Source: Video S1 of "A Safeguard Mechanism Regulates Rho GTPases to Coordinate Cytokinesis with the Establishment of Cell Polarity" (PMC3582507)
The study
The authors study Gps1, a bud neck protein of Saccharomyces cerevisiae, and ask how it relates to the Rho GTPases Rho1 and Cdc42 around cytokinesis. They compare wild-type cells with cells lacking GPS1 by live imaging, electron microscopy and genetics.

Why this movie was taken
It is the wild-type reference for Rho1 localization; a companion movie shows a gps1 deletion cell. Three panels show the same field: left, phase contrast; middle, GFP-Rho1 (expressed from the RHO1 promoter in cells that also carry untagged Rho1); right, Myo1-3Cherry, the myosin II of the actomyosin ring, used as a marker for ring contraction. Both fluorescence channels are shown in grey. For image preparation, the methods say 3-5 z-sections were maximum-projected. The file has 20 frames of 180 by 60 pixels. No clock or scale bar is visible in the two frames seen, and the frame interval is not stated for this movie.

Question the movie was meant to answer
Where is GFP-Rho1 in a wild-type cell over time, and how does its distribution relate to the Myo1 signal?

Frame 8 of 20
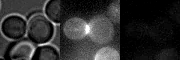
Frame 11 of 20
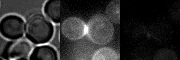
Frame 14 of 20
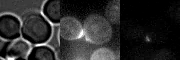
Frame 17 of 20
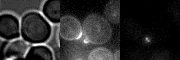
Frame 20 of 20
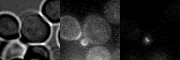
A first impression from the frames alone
The daughter's division-site Rho1 becomes an off-axis crescent on the free surface facing the mother's new bud. The band is aligned with the neck at frames 11-12. From frame 13 the daughter's GFP-Rho1 lies mostly on the part of its cortex that has opened away from the mother, on the side of the new bud, while the part still touching the mother carries little. The simplest reading is that the daughter rolls on the mother as the septum opens. The movie also allows Rho1 to be lost preferentially at the remaining contact, or to be held next to the birth scar as an early adjacent polarity zone. The mother's new Myo1 site hardly moves, so any rotation would be mainly the daughter's. Which of these acts is inference.

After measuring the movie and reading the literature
Daughter's Rho1 patch shifts sideways at cell separation
In the one yeast pair filmed, the Rho1 patch left on the daughter's division side moved about 30 degrees off the line joining the two cells as they parted, toward the mother's new bud; a turning of the freed cells is the simplest cause but was not shown.

When a budding yeast cell finishes dividing, Rho1 fills the closed neck as a band until the cells part. The first reader saw that the daughter's share then lies off the neck, toward the mother's new bud.

That is seen in 1 of 1 wild-type GFP-Rho1 cell filmed. The crescent's centre stays within 4 degrees of the cell-to-cell line in frames 7-11, reaches +20 in frame 13 and about +32 in frames 15-18 (error 3-4 degrees). The line itself hardly turns, and the shift begins as the centre distance steps up, so it accompanies separation. The only comparable printed still has its daughter patch on axis: 1 of 2 cells, so I claim nothing about wild-type cells in general.

The cause is untested. Deciding between a turning cell and Rho1 moving along the cortex needs a wall or birth-scar mark, and a second cell; neither exists here. The substitute I could run, rotation of the daughter's interior texture, gives only +2 and +6 degrees for frames 12-15 where about +25 was expected. Organelles move independently, so this does not settle it, but it counts against turning.

For turning: sliding and dimming the pre-separation profile fits frames 13-16 with R2 0.93-0.97, well above no sliding, and both edges advance through frame 15. The mother's Myo1 site moves from -38 to -53 degrees within two frames, which questions the first reader's view that it hardly moves, although that site is still forming. Mother texture gives about -40 degrees for frames 12-15, but near zero over overlapping intervals.

Against a rigid shift: after frame 15 one fit broadens. A free loss mask fits nearly as well, equally by frames 19-20. The brightening at 60-75 degrees that argues against pure loss is transient. The pre-split band is saturated. I give turning 60%, cortical migration 18%, contact loss 17%, optical causes 5%.

No companion movie tests the point. The wild-type Cdc42 daughter does move around its mother at separation, so such movement occurs, at least once.

The nearest paper is the source itself. Figure 3A prints this cell with the skew already visible and unremarked, and Figure S5A shows a daughter crescent of Fks1, temporarily skewed. Only the angle and timing are added. The finding is real in this cell, already on the printed page, and most simply mechanical.

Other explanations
1. Loss of Rho1 at the remaining contact without movement, or mixed with it: about 17%. Loss alone should not brighten cortex, and 60-75 deg brightens through frame 15, but only transiently. A free loss mask scores R2 0.94 / 0.88 / 0.84 / 0.87 / 0.81 for frames 13 / 14 / 15-16 / 17-18 / 19-20, against 0.97 / 0.94 / 0.93 / 0.91 / 0.82 for a shift: no real difference by the end. The mask has many more free parameters.
2. Rho1 moves along a still daughter cortex to a zone beside the birth scar: about 18%. The rim profile cannot tell this from turning, and the small daughter texture rotation fits it. Against: coincides with parting; the patch shifts and fades rather than growing; no Myo1 on it by frame 20.
3. Out-of-plane tilt, bud light, haze or saturation as the full cause: about 5%. The bud is resolved from about frame 15 and outside light does not rise at 60-75 deg in frames 12-15. Tilt could alter the apparent angle.
4. Neighbour pressure or bud wedging as the driver of a turn: compatible with the main explanation, untested.

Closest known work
PMC3582507 (source, opened in passages): nearest. Same cell and same skew printed in Fig 3A; daughter retention in S1B; a similar Fks1 crescent in S5A. Left as new: only the measured angle and timing in one cell.
PMC4038553 (opened in passages): GFP-Rho1 at the telophase neck and Rvs167 on both sides of it after ring contraction; no post-separation angle in the passages read.
PMC4951512 (review, opened in passages): Rho1 moves to the neck, daughter-specific septum degradation; no off-axis Rho1 crescent in the passages read.
PMC3577668, PMC10617600 (title and abstract opening only): daughter polarization and axial landmarks through Cdc42.
Searches for cell rotation or a hinge at budding-yeast separation gave nothing on point.

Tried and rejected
First circle fit lost the daughter at frame 13; replaced by a constrained search. Interior-texture rotation: inconsistent for the mother, inconclusive or against for the daughter. Axis swing rejected. Neighbour haze and bud bleed-through not sufficient. Loss-only disfavoured but not rejected. Companion movies gave no second wild-type Rho1 cell.

